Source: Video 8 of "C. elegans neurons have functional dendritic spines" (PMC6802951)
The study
The authors use light and electron microscopy, live imaging and genetics to examine small protrusions, called spines, on the dendrites of DD GABAergic motor neurons in living worms, and test how they relate to input from cholinergic motor neurons.

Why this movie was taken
It is the control for an optogenetic experiment. DD neurons express the calcium sensor GCaMP6s (brighter when calcium rises); cholinergic VA and DA neurons express the red-light-activated channel ceChrimson plus a nuclear GFP. These L4 worms were grown with ethanol carrier but without all-trans retinal (ATR), the cofactor ceChrimson needs; a companion movie shows ATR-grown worms. Worms were glued down and imaged in a single plane at 2 frames per second for about 15 s, with a brief 561 nm flash every 2.5 s (marked by a pink circle). Three panels show three examples, each with its own 2 µm scale bar; the clock is at top right. Rainbow Dark pseudo-colour: warmer is brighter. Arrows: spines. Asterisk (left panel): DD cell body.

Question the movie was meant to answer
Without ATR, does the GCaMP6s signal in DD spines change over time, and does any change relate to the light flashes?

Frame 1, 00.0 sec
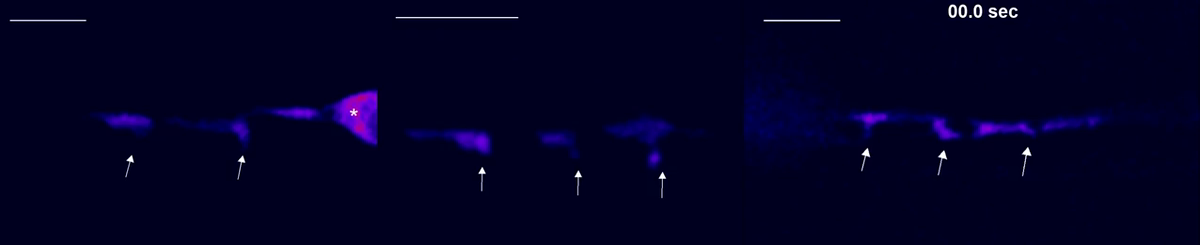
DD neurons are GABAergic motor neurons that, in L4 worms, receive cholinergic input along their ventral cord dendrites and inhibit dorsal body muscle. In this circuit cholinergic motor neurons excite muscle and also activate GABA neurons that inhibit the opposite side (PMC2787625), so the body bends. Spines on the dendrite carry acetylcholine receptor clusters at their tips (PMC6057746), so transmitter released there should depolarise DD and raise calcium through the receptors, voltage-gated channels or internal stores. GCaMP6s reports the calcium but not its route.

The experiment flashes light meant to drive VA and DA neurons through ceChrimson. Without ATR that channel should not work, so any DD signal here should reflect ongoing network or intrinsic activity, or an effect of light that does not need the channel.

At time zero, with no flash marked, GCaMP6s already shows the arrowed spines and shafts of all three DD neurons, apart from the middle neuron's faint second spine. The cell body is brighter than its dendrite, probably because its thicker volume holds more sensor, so this need not mean higher calcium. Breaks in the dendrite probably mark stretches leaving the single focal plane. Brightness alone cannot give a calcium level, and one frame cannot distinguish rest from the tail of an earlier transient, so each spine must be compared with itself over time.

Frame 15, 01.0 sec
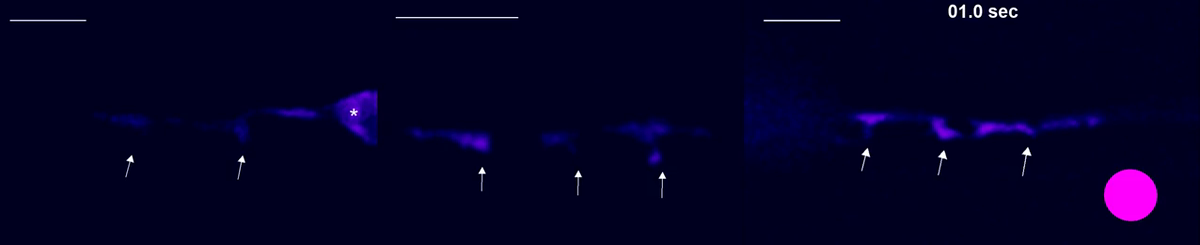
The left DD neuron loses GCaMP6s signal in every part as the first flash arrives: its soma falls by nearly half and both arrowed spines by more than half. The middle neuron also falls, by about a quarter in its first spine, last spine head and shaft, while the right neuron hardly changes. No arrowed spine shows a clear rise, but a small response riding on these steep declines could be hidden.

A decline shared by soma and dendrite suggests a cell-wide change rather than an event confined to one spine. The left neuron may be clearing calcium from earlier spontaneous activity through pumps and exchangers; evoked GCaMP6s transients in worm GABA neurons decay with a time constant of about 1.1 s (PMC6057746), which is compatible. Sensor entering a dark state once imaging starts, or a focus shift, could also dim it, but the right neuron's steadiness argues against a loss shared equally by all three.

In the companion ATR-grown worms, spines brighten in the flash-marked frame itself. This frame is therefore a valid place to look for a response, not one taken too early.

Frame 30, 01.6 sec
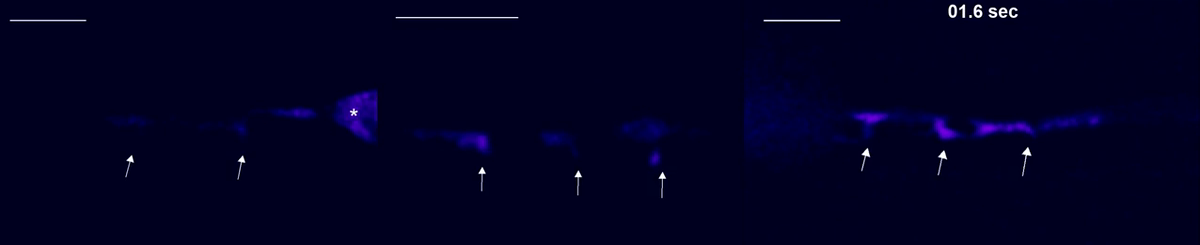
About 0.6 s after the flash, no DD spine shows a calcium rise in any of the three examples. Cholinergic drive evokes GCaMP6s responses in GABA neurons after about 0.2 s, and none without retinal (PMC6057746), so an evoked rise should be visible by now. The result fits VA and DA neurons staying undriven without ATR, although a weak response under the falling signal is not excluded.

In the left neuron, GCaMP6s falls by more than half in both spines and by about a third in the dendrite beside the soma, while the soma loses about a fifth. Calcium clearance could explain this, as thin processes have more membrane per volume and so can extrude calcium faster, but slight defocus would also dim them first. The middle neuron fades too, by about a quarter in its first spine, a fifth in its last spine head and more in the shaft above that head. The right neuron, level until now, loses about a tenth in its shaft and last two spines. Its small loss is shared by the blurred tissue beyond its first spine, so some dimming common to each recording probably adds to the cell-specific declines.

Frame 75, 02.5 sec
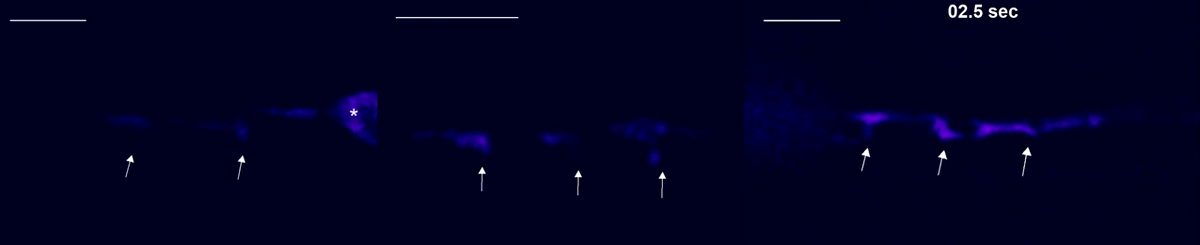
The DD neurons stay quiet through about 1.5 s after the flash, with no sustained calcium rise in any arrowed spine. That covers most of the time in which GCaMP6s should report a delayed synaptic response, so it strengthens the case that this flash did not drive detectable input onto DD without ATR. A calcium change too small for this dim signal remains possible.

The left neuron's decline has largely levelled off. The dendrite next to the soma loses a little more GCaMP6s signal early on, then holds, while the soma barely changes. Calcium there has probably settled near its resting level, where extrusion balances leak. Both left spines look marginally brighter at the end, but only within frame-to-frame flicker, so slight refocusing is as likely as calcium entry. In the middle neuron, the last spine's head dims and stays dim without a matching loss in the first spine, so local calcium clearance or a small focus shift could explain it. The right neuron remains nearly steady.

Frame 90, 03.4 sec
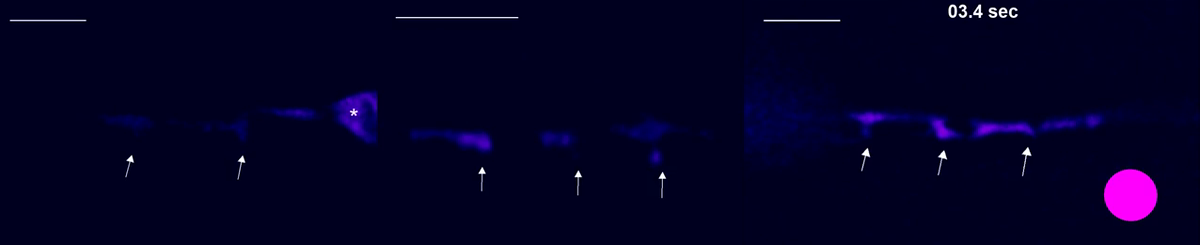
The DD neurons brighten as the second flash arrives. In the left neuron GCaMP6s rises by about a quarter in the soma and by about a third in the adjoining dendrite and farther spine, with little change in the nearer spine. In the middle neuron the first spine rises by about half, the last spine's head by about 40%, and the dendrite beside the second spine nearly doubles. The right neuron rises less, by up to about a fifth in its third spine and the dendrite beyond it.

This cannot be dismissed as too early for a response, because ATR-grown spines in the companion movie also brighten in flash-marked frames. Calcium entry, from weak residual channel activity or another light effect, is therefore possible. But the out-of-focus tissue beside the right neuron brightens by about 15% too, so part of the rise is probably not DD calcium. Each flash-marked frame follows a longer pause (here 0.9 s, against about 0.3 s), and GFP can recover from a transient dark state when sampling slows (PMC4169462); extra flash light could also add signal. The larger rises in the left and middle neurons are not explained by a uniform effect.

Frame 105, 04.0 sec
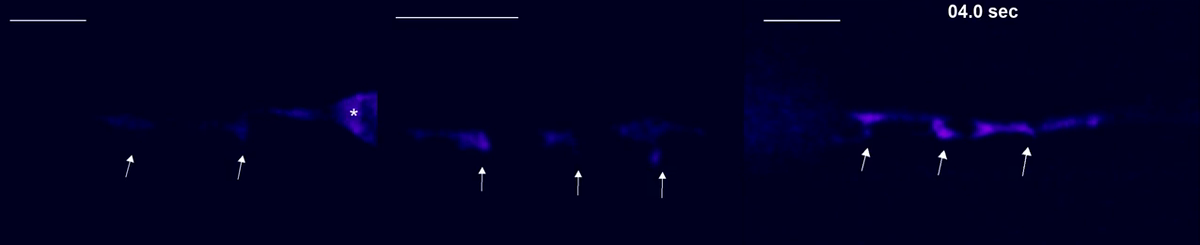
The DD neurons lose most of the flash-frame brightening within about 0.6 s. In the left neuron the soma falls by about a sixth and the dendrite and farther spine by about a third, while the nearer spine hardly changes. In the middle neuron the first spine falls by about a quarter, the last spine's head by about a fifth and the dendrite beside the second spine by about a third. The right neuron's spines dim too, by about 5 to 12%.

The loss does not rule out a brief calcium rise, because some ATR-grown spines also fall steeply between the flash-marked frame and the next one. Those spines can, however, keep raised signal after early flashes, whereas here the levels are only slightly above those before the flash. A fast recovery and loss of sensor brightness around the imaging pause would produce this sawtooth, and all three neurons share its direction. The movie therefore shows a short flash-linked signal without a sustained calcium transient, and does not identify its source.

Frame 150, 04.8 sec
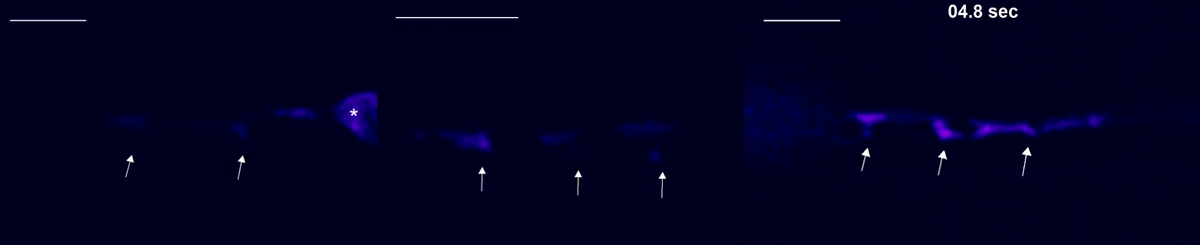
The DD neurons stay without a calcium rise to about 1.4 s after the second flash, so the second stimulus now matches the first through most of the GCaMP6s response window. This fits VA and DA neurons that are not releasing light-evoked acetylcholine without ATR, though weak input could go undetected.

Only the middle neuron changes clearly. Its last spine head dims by 4.6 s and stays dim, and the dendrite above it also weakens, while the first spine largely holds. Its second spine appears faintly at 4.3 s and is lost by 4.6 s, probably too brief for a GCaMP6s transient, which usually decays more slowly, so focus or noise is likelier. The last head also dimmed at a similar delay after the first flash, then partly recovered. Two dips cannot establish light-linked inhibition, and local clearance or a small tilt out of focus remains plausible. The left and right neurons show no comparable fall, consistent with calcium near rest.

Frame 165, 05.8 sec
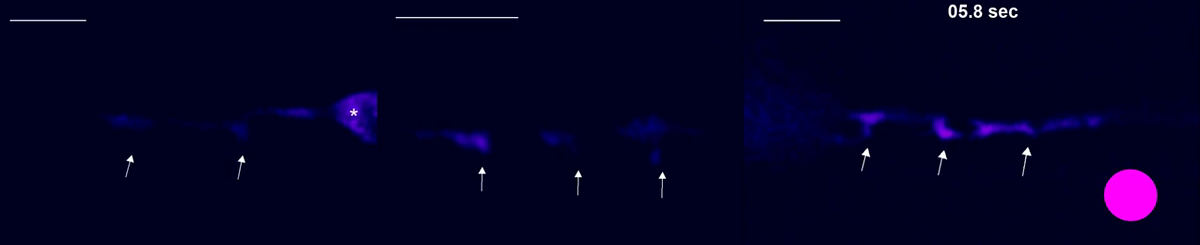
All three DD neurons brighten as the third flash arrives. In the left neuron GCaMP6s rises by about a quarter in the soma and adjoining dendrite, and by more in both spines, where faint signal makes the fraction less reliable. In the middle neuron the first spine and last spine head rise by about a quarter to a third, and the faint shaft above that head roughly doubles. The right neuron rises by about 8% in its second and third spines and by about a quarter in its first, with almost no change in the shaft.

This repeats the second flash, so chance alone is less likely. A spontaneous calcium rise in one cell would not explain three separate recordings brightening on the same marker. Tissue out of focus beside the right neuron again gains about 15%, where a focus shift should matter little, so added light or sensor recovery during the imaging pause probably contributes. Because 4.8 to 5.8 s is unseen, the start of the rise cannot be placed against the flash. The extra rise in the left and middle neurons could include calcium entry, but cannot be assigned to VA or DA release without an independent marker.

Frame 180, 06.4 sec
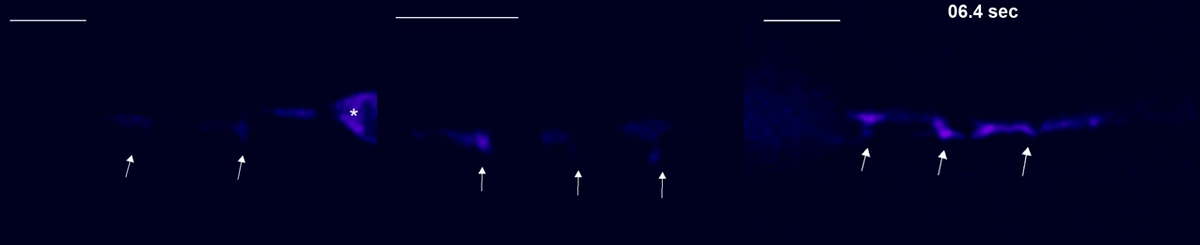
The third-flash brightening is largely gone about 0.6 s later. The left neuron's soma falls by about an eighth, its nearer spine by about a fifth and its farther spine by more than half. The middle neuron's first spine loses about a quarter, the shaft above the last spine more, and the last spine head about a sixth. The right neuron dims by about 8 to 14% in its second and third spines and more in its first.

Most parts are now close to their level before the flash, so no DD spine carries a calcium transient forward. This is the second rise and fall shared in direction by all three recordings. It fits a brief light-linked change in the sensor or detected light better than independent focus shifts, though a fast calcium component in the left and middle neurons remains possible. Sustained cholinergic drive is not supported: with ATR, one companion dendrite stayed well above its starting level after the first two flashes.

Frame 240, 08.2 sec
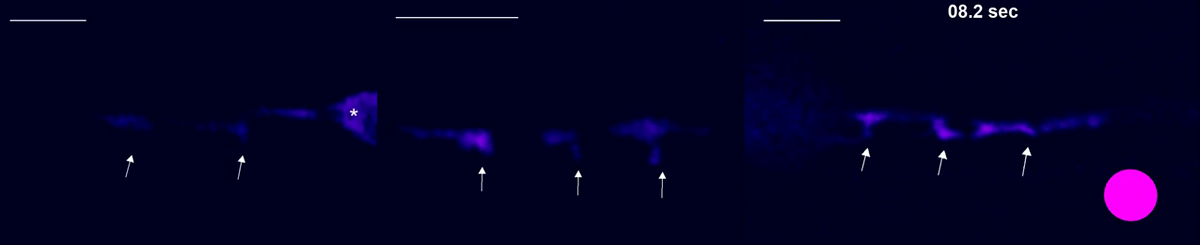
The DD neurons stay low until 7.2 s: the left soma loses about a seventh and the middle first spine holds. At the fourth flash GCaMP6s then rises in every example. The middle neuron's first spine doubles, its last spine head gains about half, its thin second spine reappears, and the shaft above the last spine brightens several-fold from a very faint level. In the left neuron the soma gains about a quarter, and the dendrite and spines gain more. The right neuron's shaft and spines rise only about 6 to 9%.

This is the third shared flash-frame rise. The out-of-focus tissue beside the right neuron again gains about 15%, so the small rise there need not be calcium. The middle neuron's response is too large to be explained by that shared component alone. A calcium rise across its dendrite, or the dendrite moving closer to the focal plane, could add to it, and thin parts reappearing together suits either. Without a calcium-insensitive label the two cannot be separated, and 7.2 to 8.2 s is unseen. If calcium has entered, some signal may persist in the frames that follow.

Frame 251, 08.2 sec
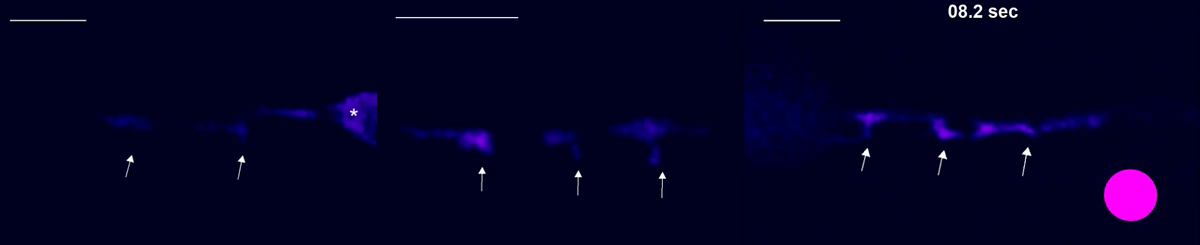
The DD neurons have had no time to change: the clock still reads 8.2 s with the fourth flash marked, and GCaMP6s is the same in the spines, dendrites and left soma. This is almost certainly the same exposure shown again, so its steadiness is not evidence that calcium is holding at a plateau.

The cause of the brightening therefore stays open. Similar but smaller rises came with the second and third flashes and had largely fallen about 0.6 s later. Persistence in the middle neuron this time would separate it from that brief shared pattern, favouring calcium entry or a lasting focus shift; a quick loss alone would not exclude a short calcium response.

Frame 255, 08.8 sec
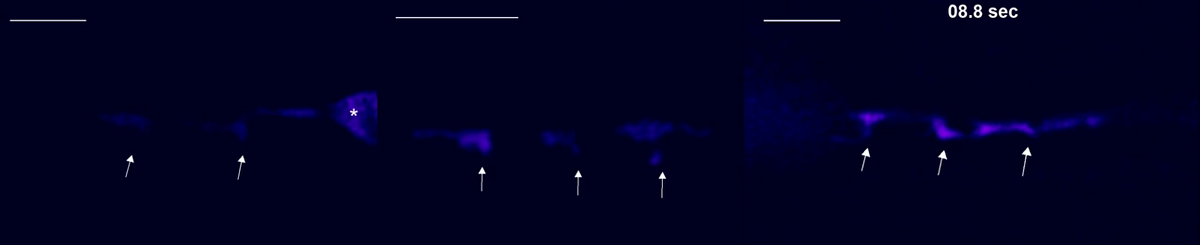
The middle DD neuron keeps part of its fourth-flash brightening, unlike after the earlier flashes. About 0.6 s later its first spine has fallen by a quarter but remains about half above its 7.2 s level. The shaft above the last spine is still about three times its very faint earlier level, and that spine's head is about a fifth higher. A calcium rise decaying across the dendrite could leave this, but so could the whole segment settling nearer the focal plane; nothing here measures focus separately.

The left neuron gives back most of its rise: the soma returns to its earlier level and the dendrite beside it and both spines fall. The right neuron also dims, by about 7 to 12% in its shaft, first spine and third spine. Those two follow the brief flash-linked pattern seen before. The middle neuron therefore provides the first possible sustained change after a flash in this ATR-free control, but in one cell and after only one flash, so it cannot establish cholinergic input.

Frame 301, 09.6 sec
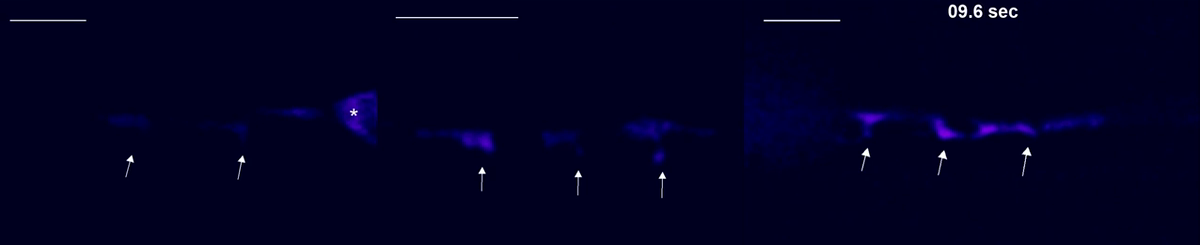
The middle DD neuron stays brighter than before the fourth flash through about 1.4 s. Its first spine settles about 45% above its 7.2 s level and the shaft above its last spine about three times its faint earlier level, with little further decay from 8.8 to 9.6 s. The last spine's head brightens slightly at 9.3 s, then eases. A calcium rise in the dendrite is possible, but a transient should keep falling, whereas this is closer to a step. The last head and first spine also shift slightly along the dendrite at 9.3 to 9.6 s, so small body movement and a change of focus are at least as likely.

The left neuron's spines and dendrite fade further. In the right neuron the spines hold nearly level and the dendrite past the third spine loses about an eighth. Neither shows a lasting response, as expected if VA and DA neurons are not driven without ATR. The middle neuron's step prevents a simple claim that no signal outlasts a flash.

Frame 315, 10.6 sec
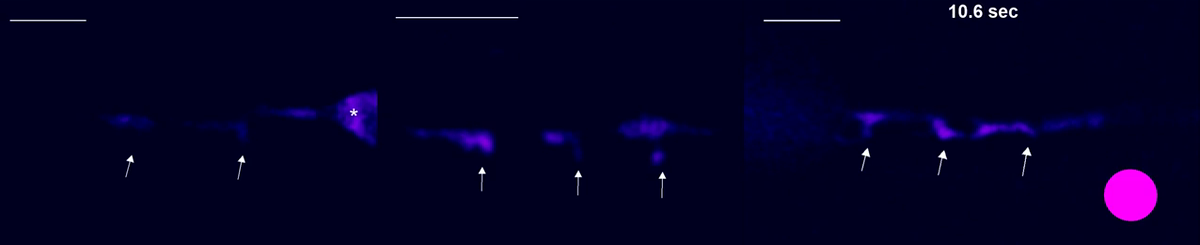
All three DD neurons brighten at the fifth flash, and the middle one most. Its first spine and last spine head rise by more than half, the shaft above that head doubles, and the segment beside the second spine rises more than twofold, with the second spine visible again. In the left neuron the soma rises by about half, and the dendrite and both spines by more. The right neuron's changes are much smaller, up to about 15%.

The middle rise comes on top of the level kept since the fourth flash, and spine heads and shafts take part together, as a dendrite-wide calcium rise or a whole-segment focus shift would give. The same sign of change in three recordings at four successive flashes makes chance focus shifts alone unconvincing. The imaging pause before each marked frame, flash light reaching the detector, weak residual channel activity and a reaction to light itself could each recur. Tissue out of focus beside the right neuron gains about a tenth, so a small non-calcium part is likely; the much larger left and middle rises are not accounted for by it alone.

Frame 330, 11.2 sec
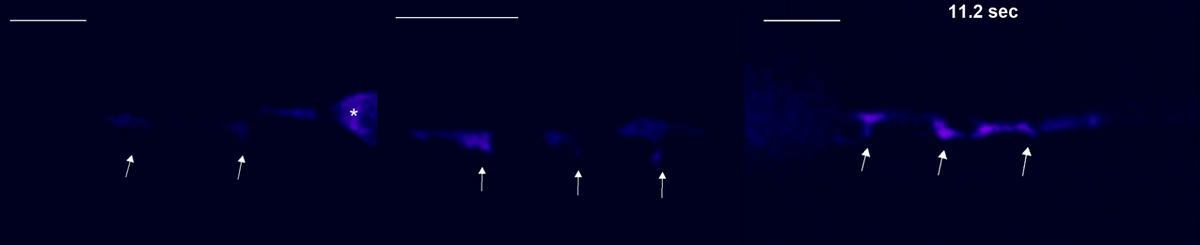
The fifth-flash brightening has fallen steeply about 0.6 s later. In the left neuron the soma loses a quarter, the nearer spine and dendrite more than a third, and the farther spine half. In the middle neuron the first spine returns to its pre-flash level, while the shaft above the last spine and that spine's head each lose nearly two thirds and end below theirs. The right neuron's spines and shaft dim by about 4 to 9%.

The middle neuron has therefore kept the raised level in its first spine but lost it near its last one. Calcium clearance could differ between the two, but a tilt or shift that takes only one stretch out of focus is at least as likely. Rapid loss by itself does not separate calcium from artefact, since ATR-grown spines also fall sharply at this delay. The absence of carry-over in most parts gives no support for sustained cholinergic drive without ATR, while the repeated rise with each marked frame remains to be explained.

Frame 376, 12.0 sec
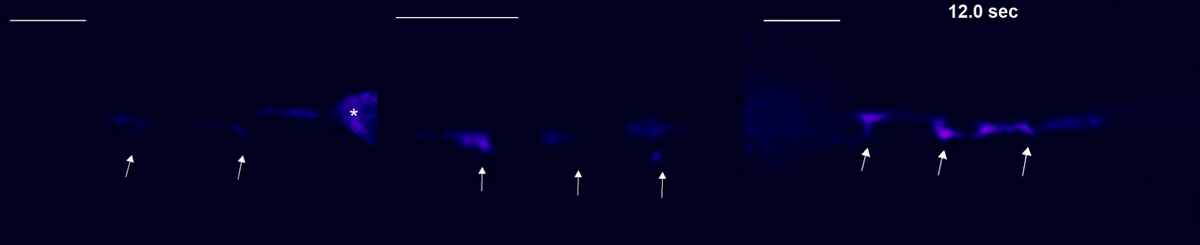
No DD neuron develops a late calcium rise up to about 1.4 s after the fifth flash. This is what VA and DA neurons releasing no light-evoked acetylcholine without ATR would give, though input too weak for the sensor could be missed.

The small changes do not spread or build as a transient should. In the middle neuron, the thin dendrite beside the first spine fades by 11.4 s, partly returns and fades again, while the spine dips slightly and recovers. The last spine's head and its shaft both brighten a little at 11.7 s, then ease back. Slight movement through the focal plane is likelier than calcium confined to that head, since its shaft takes part. The left soma wavers without a trend, and the left nearer spine fades by about a third from an already faint level. The right neuron's spines hold nearly level, so bleaching within this interval has probably not hidden a response there.

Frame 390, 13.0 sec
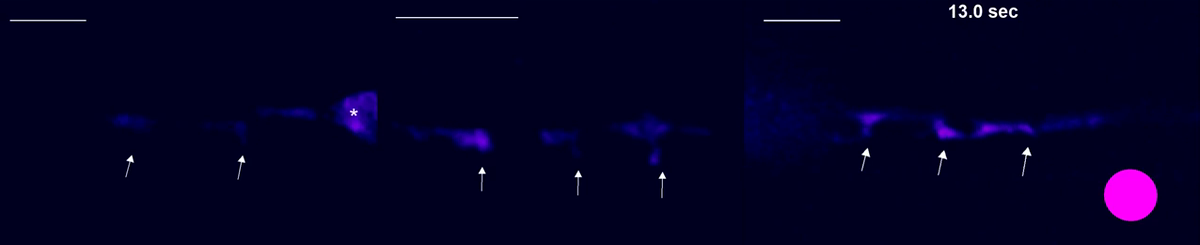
The DD neurons brighten again at the sixth flash, the fifth in a row with a shared rise. In the middle neuron GCaMP6s rises by more than a third in the first spine and by about three quarters in the last spine's head, with the neck joining that head to its shaft now visible and dim dendrite reappearing beyond it. In the left neuron the soma gains nearly a fifth and both faint spines more, but the dendrite beside the soma little. The right neuron rises by about 5 to 12% in its shaft and last two spines and by about a third in its first.

Spine, neck and shaft brightening together is compatible with calcium across the dendrite, and a response can appear in a flash-marked frame, as in the ATR-grown worms. But blurred tissue beside the right neuron again gains about 14%, so part of the rise is probably sensor recovery over the preceding pause or light at the detector. Thin parts reappearing together would also fit a small flash-linked movement into focus. A spontaneous rise between 12.0 and 13.0 s is possible in one cell but hard to reconcile with all three.

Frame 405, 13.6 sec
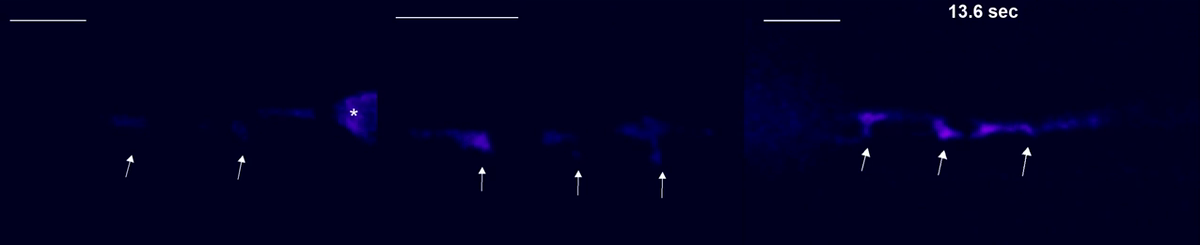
The DD neurons again lose the flash-frame brightening by about 0.6 s. In the left neuron the soma falls by about a quarter, the dendrite beside it by nearly half and both spines by more than a third. In the middle neuron the first spine loses a third and the last spine's head and shaft about half, but the neck between them stays visible. A neck holding its signal while both ends fade is not what calcium draining from the spine alone should show, so a small change of focus probably contributes.

The right neuron's second and third spines dim by about 12% and 6%, while its shaft holds. Every rise from the second flash onward has largely reversed by the next frame, except part of the middle neuron's after the fourth. This favours a brief light-linked change over a long transient, without excluding a short calcium component. Nothing here shows sustained cholinergic drive without ATR.

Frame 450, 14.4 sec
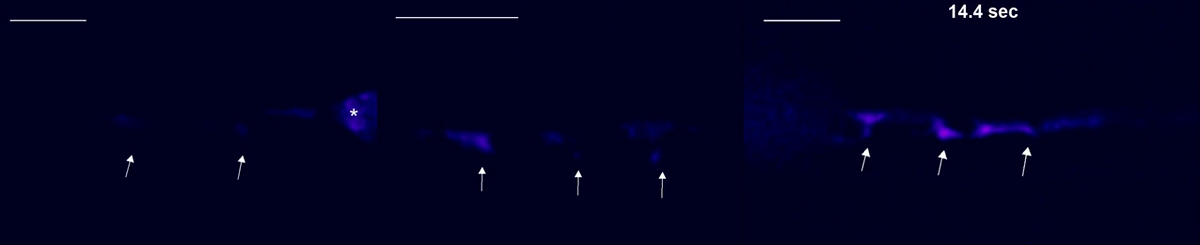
The DD neurons show no late calcium transient up to about 1.4 s after the sixth flash. The left neuron ends at its dimmest, with its soma down nearly a fifth since 13.6 s and its farther spine and adjoining dendrite fainter. Continued calcium decline, bleaching or defocus could each do this. The right neuron's spines change little over this interval, but since the start its shaft has lost about a third and its third spine about a quarter, so slow bleaching there is likely.

In the middle neuron, the last spine's neck fades by 13.9 s while its head persists as a separate spot beneath a dimming shaft. A calcium compartment in the head is possible, but the head rises only slightly before easing back, so the thin neck probably just fell below detection or left focus.

Across about 14 s, no arrowed spine shows a sustained rise repeated from flash to flash, as expected if ceChrimson without ATR leaves VA and DA neurons undriven. The short rises in flash-marked frames from the second flash onward remain unexplained, so this control is not fully silent.

